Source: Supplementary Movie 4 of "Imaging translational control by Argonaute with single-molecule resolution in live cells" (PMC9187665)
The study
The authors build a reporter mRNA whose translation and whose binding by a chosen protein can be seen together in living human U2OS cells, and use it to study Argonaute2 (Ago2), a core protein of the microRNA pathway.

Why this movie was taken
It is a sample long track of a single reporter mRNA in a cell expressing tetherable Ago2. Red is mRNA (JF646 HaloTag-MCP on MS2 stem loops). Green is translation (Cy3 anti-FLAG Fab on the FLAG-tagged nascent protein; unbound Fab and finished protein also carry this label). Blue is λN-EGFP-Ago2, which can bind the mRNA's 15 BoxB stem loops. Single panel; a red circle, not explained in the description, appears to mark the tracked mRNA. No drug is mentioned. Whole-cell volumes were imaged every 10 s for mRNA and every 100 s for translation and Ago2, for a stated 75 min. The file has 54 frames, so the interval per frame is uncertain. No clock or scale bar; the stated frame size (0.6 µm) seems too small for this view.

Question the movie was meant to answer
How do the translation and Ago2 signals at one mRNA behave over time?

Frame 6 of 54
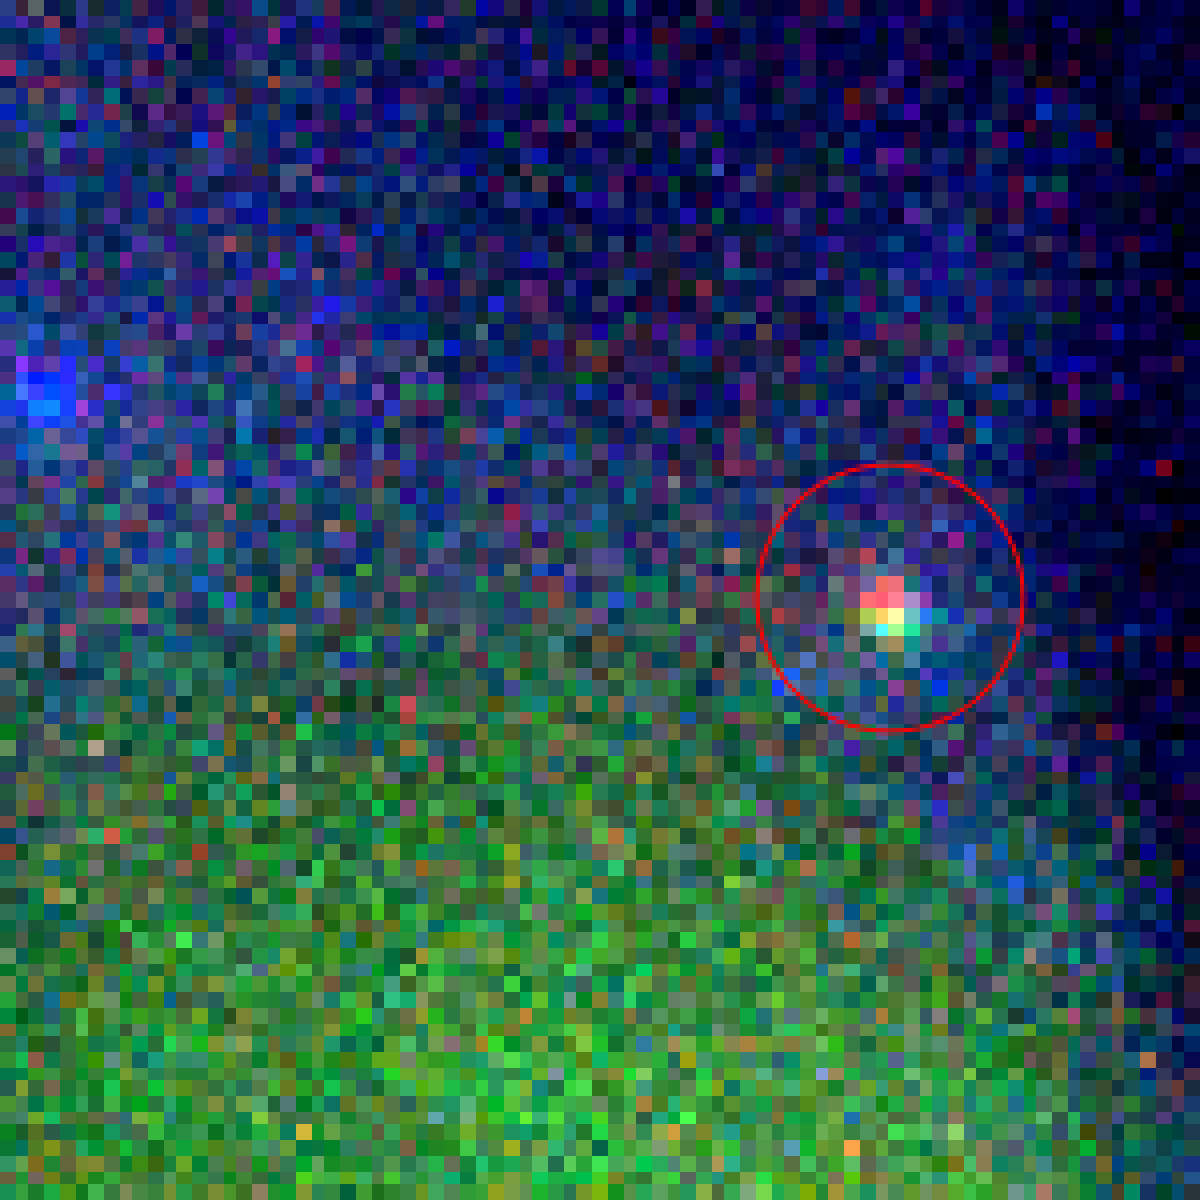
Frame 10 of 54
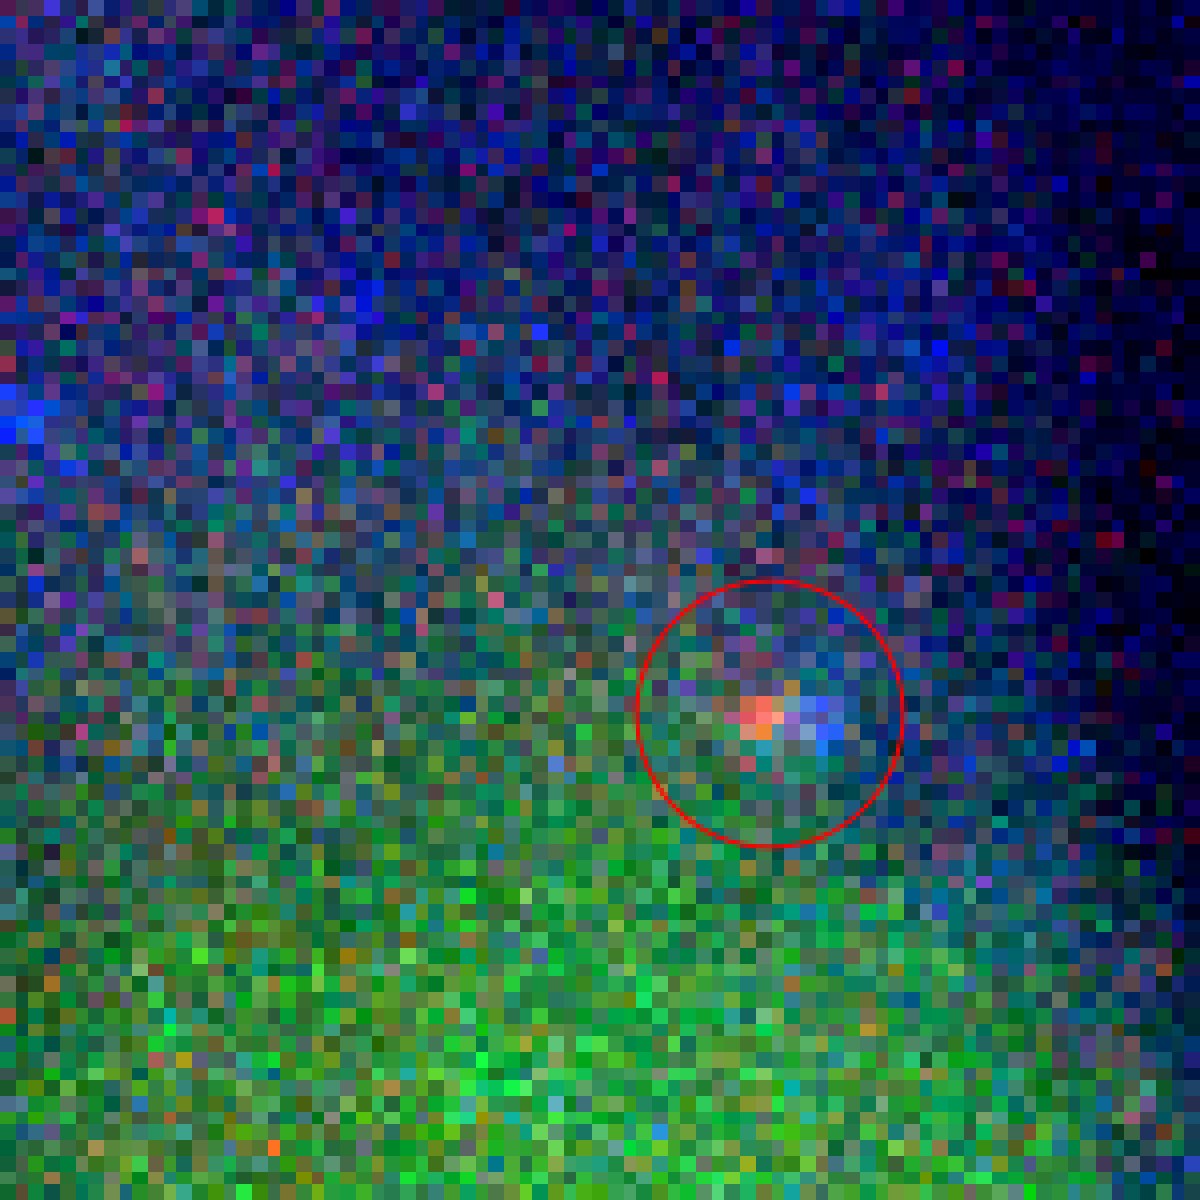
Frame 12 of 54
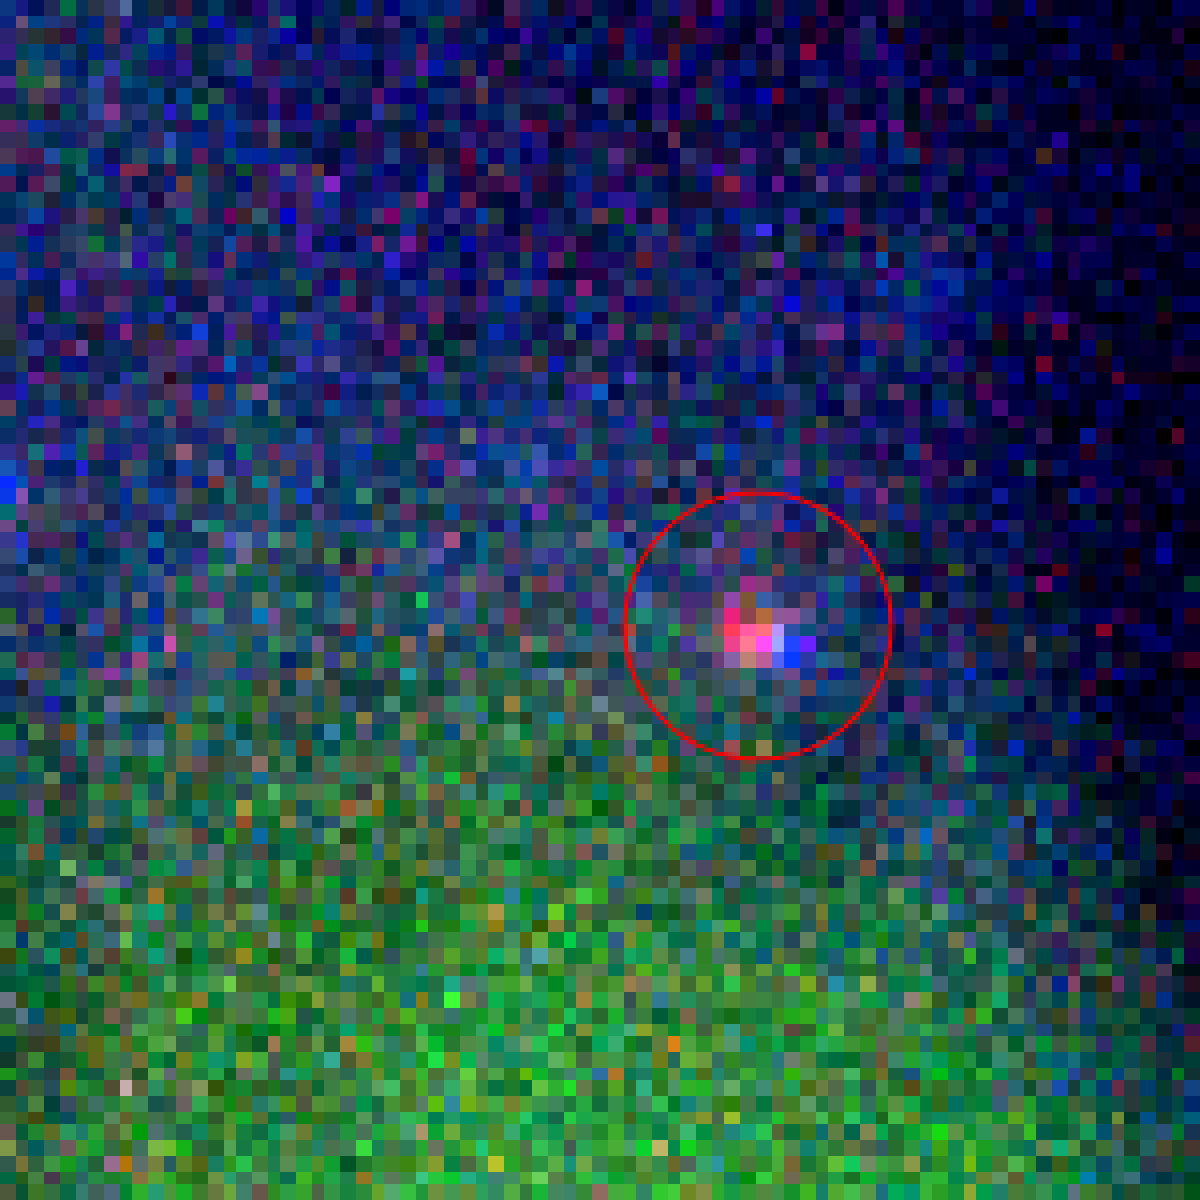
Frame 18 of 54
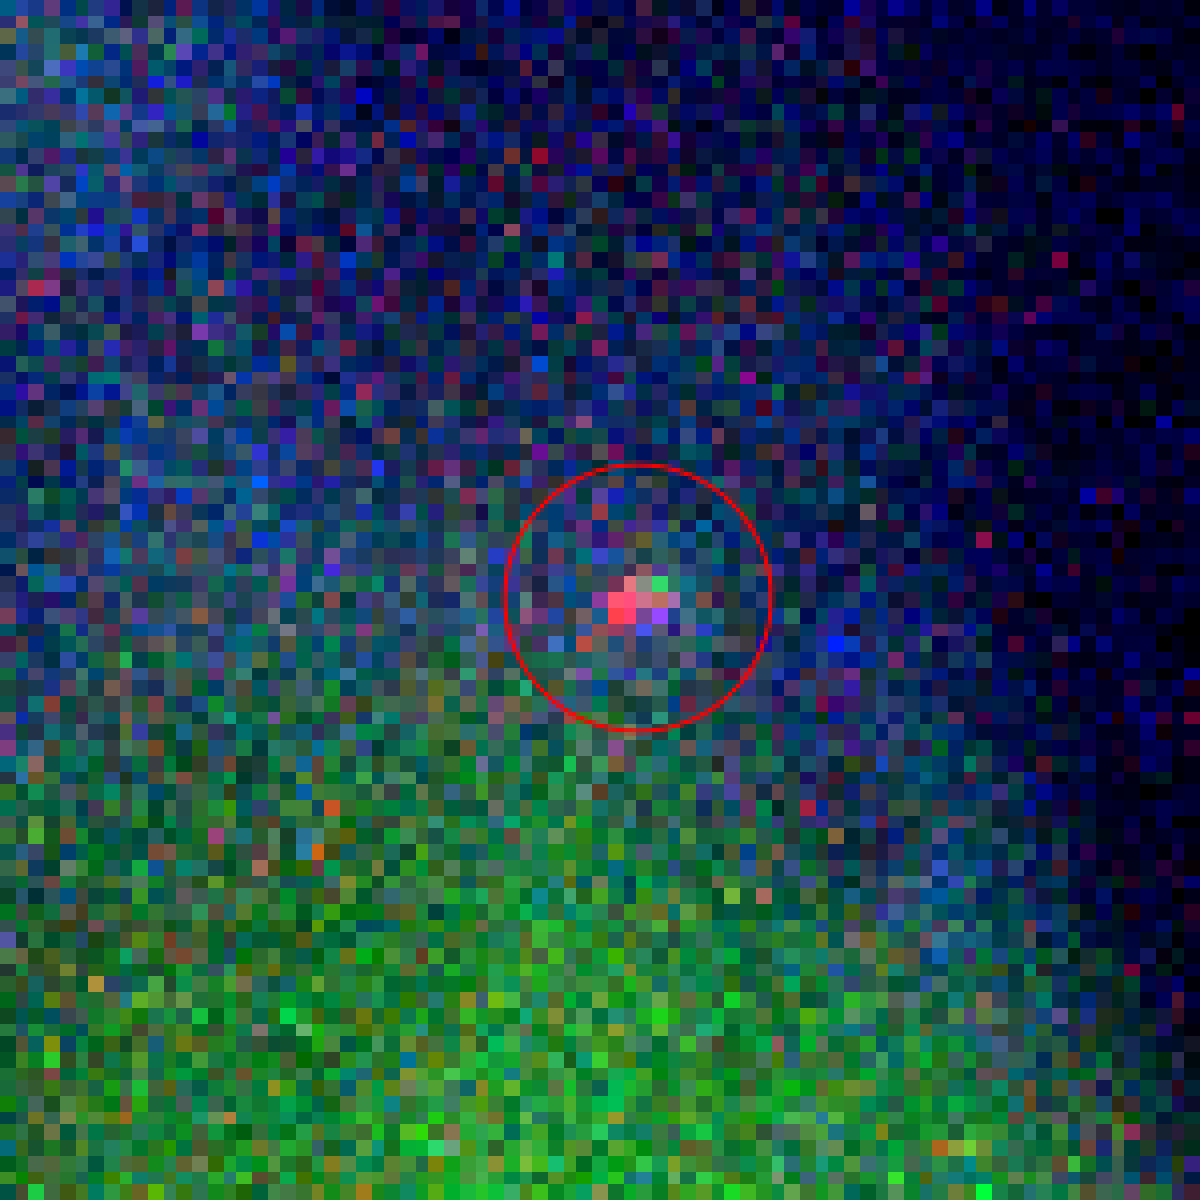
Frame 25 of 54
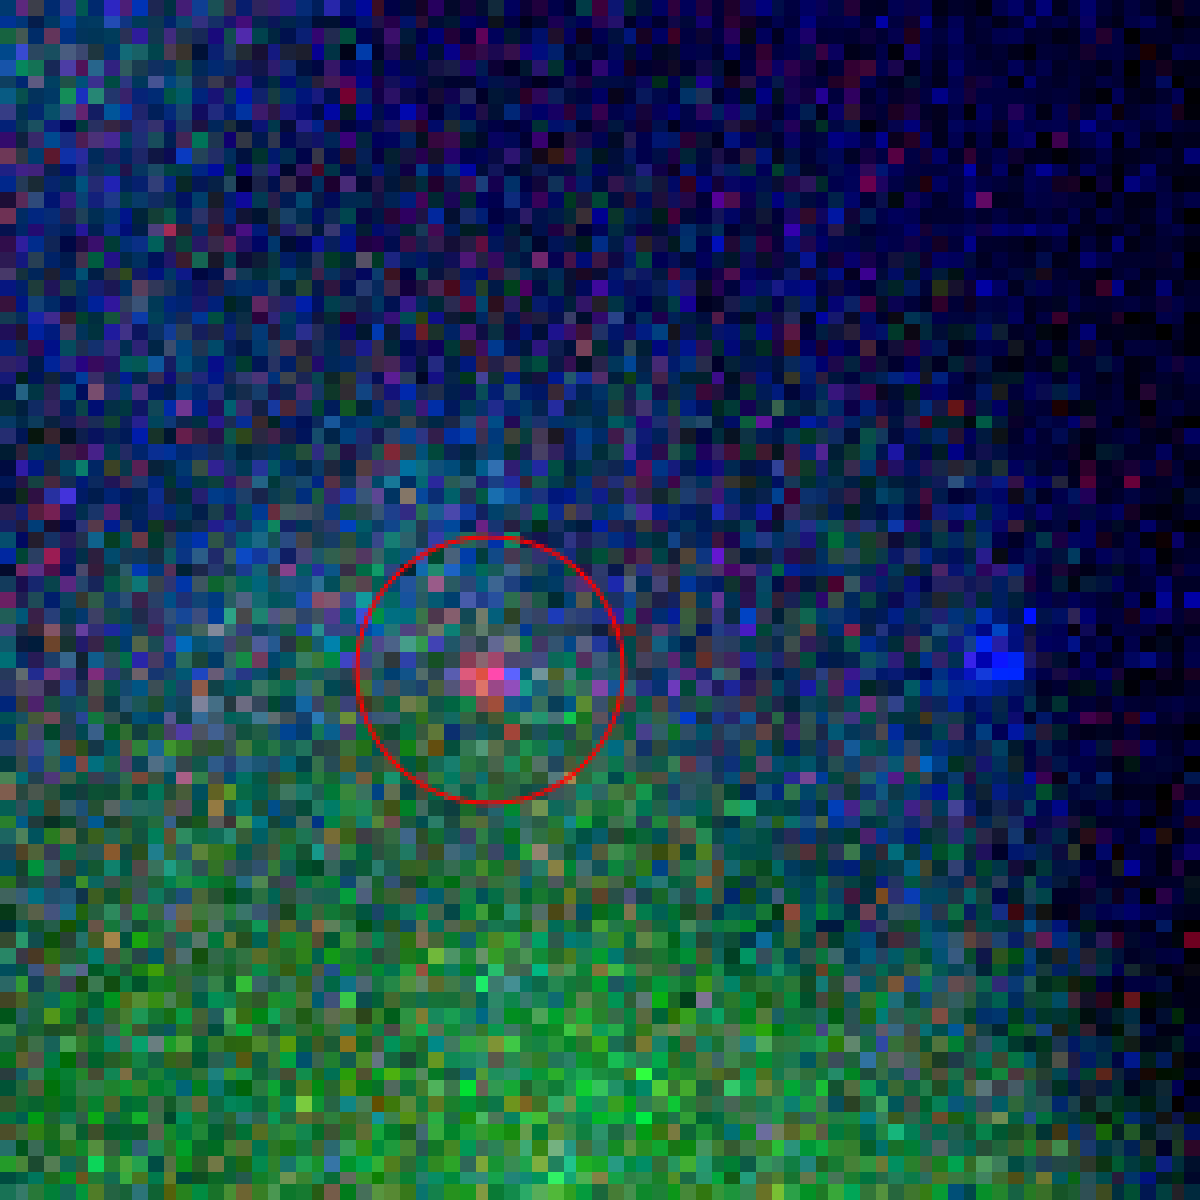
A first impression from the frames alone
The bright Ago2 seen on the mRNA may be a pre-existing Ago2 body that the mRNA moves up to and leaves. Seen: a small Ago2 focus is already on the inner side of the mRNA around frames 6-8. As the mRNA moves inward past that place, the Ago2 patch appears on its edge-facing side in frames 10-12. It overlaps the mRNA in frames 12-14, then stays behind and moves slowly toward the edge in frames 16-29. One body that stays nearly in place through frames 6-16 would explain why the focus changes sides. Fab falls from its maximum (frames 4-5) to about half and then a quarter over the same encounter. Inference: contact with an Ago2-rich body, perhaps a P-body, rather than step-by-step BoxB loading, could supply Ago2 or repressors and then separate (a 'hit-and-run' handover). This revises the notes, which treat the inner focus and the edge-side patch as possibly different particles. Faintness and missing intermediate positions leave identity uncertain, and coincidence is possible.

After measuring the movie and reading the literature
A separate Ago2 body beside one mRNA
In one track, the bright Ago2 spot that overlaps a fading messenger RNA later sits up to 5 µm away as a separate body, while the RNA keeps a dim Ago2 signal of its own; whether their meeting affected protein production cannot be told from this movie.

What cannot be tested comes first: depth, P-body identity, and whether Fab loss follows contact in other tracks. This is one mRNA, one encounter, one movie.

The mRNA moves inward from the cell edge while its nascent-protein (Fab) signal fades, and an Ago2 focus brightens beside it. The first reader proposed that this focus is a separate body that the mRNA meets and leaves, perhaps handing over repressors.

The separation is seen. In 15 of 15 frames from 16 to 30 a bright Ago2 focus can be fitted away from the mRNA, beyond 8 px in 13, and up to 41 px (about 5 µm) away. The earlier part is less certain. The colours are offset by about 1.5 px, and the Methods describe two cameras. After correction, Ago2 in frames 6-7 is mainly at the mRNA. Only frame 8 clearly shows two peaks, one at the mRNA and one 5.3 px inward. Short steps link that inner focus to the patch of frames 10-16, but frame 9 is weak and two bodies, or shedding from the mRNA, remain possible.

The mRNA also has its own dim Ago2 when the body is far: 21.7 against 0±8.7 at random sites, in 70% of 23 frames above the null limit. It is intermittent and already visible in frame 2. Ordinary tethering and a neighbouring body can therefore both be true.

Handover is untested and not favoured. Fab falls from 68 in frames 2-5 to 45 in frames 6-9, then 19 in frames 12-14, and bleaching is too small. Against an early start, the decline is not significant on frames 2-7 alone, nearly vanishes with my other aperture, and the largest late drop falls inside the encounter. Harringtonine runoff argues against an initiation block beginning at contact, but not against abrupt ribosome loss there. mRNA-site Ago2 is not clearly higher afterwards.

Fig. 4A plots this same track with an Ago2 'tethering' peak during the encounter, measured in a 6-px disc on best-Z slices. A neighbour at similar depth would enter that disc. My 2D trace matches the plotted Ago2 only modestly (r = 0.43, or 0.64 with a two-frame shift), so contamination is possible but not shown. The passages read mention no separate body.

None of four other movies opened repeats the event cleanly. mRNAs at P-body edges are already documented. What is left is one example in which a neighbouring Ago2 focus can be told from Ago2 at the mRNA, and a reason to check depth in the raw volumes.

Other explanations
IDENTITY. Two different bodies (frame 8 and frames 10-30): 0.3; frame 9 is weak and on the other side. Shedding of Ago2 from the mRNA: 0.2; for it, no certain body before frame 8 and a shared 11-to-12 step (-5.4 px body, -3.7 px mRNA in y); against, two peaks already in frame 8. Co-movement in y (r 0.74, n 5) does not decide, since r is about 0.5 in frames 16-30 when mostly far apart.
CAUSE. Hit-and-run handover: 0.15. For: steepest late Fab drop at overlap. Against: mRNA-site Ago2 is present before overlap and not clearly higher after (17-20 in frames 2-9, 14 in 16-20). Delivery of other repressors is untested.
ARTEFACT. Camera offset: explains about 1.5 px, not the later separation. Bleaching: background change is too small. Overlap in projection at different depths: cannot be tested and stays open.
P-body identity: cannot tell.

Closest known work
Nearest opened: PMC10526803, live single mRNAs at P-body and stress-granule edges, about 80% of colocalised mRNAs at boundaries. Same: mRNA beside a body. Differs: no tethered Ago2 and no translation readout in the passages read. It cites Pitchiaya 2019 on single-RNA recruitment to P-bodies, which my search did not find and I did not open.
PMC9187665 (opened): the same track, read as tethering and runoff; later P-body gathering.
PMC8931058 (opened): fixed U2OS cells with AGO2 staining; passages read show no encounters in time.
PMC10979015 (abstract only): mRNA granules in pre-existing P-bodies on induced decay.
Left as new: one track in which a separate Ago2 focus can be told from mRNA-site Ago2 during Fab loss.

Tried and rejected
Phase-correlation drift returned about zero and may be locked to fixed shading; not used. Co-movement does not separate binding from shared motion. Automated Movie 1 count picked noise and was discarded. Movie 6 spot list is limited by compression and circle jumps. Neighbour focus in frames 38-54 (2.5-10 px) comes when Fab is at background, so says nothing on silencing. Approach in frames 19-20 shows no Ago2 gain at the mRNA, but Fab was already low. Withdrawn from my first version: that Fab decline before contact is established.

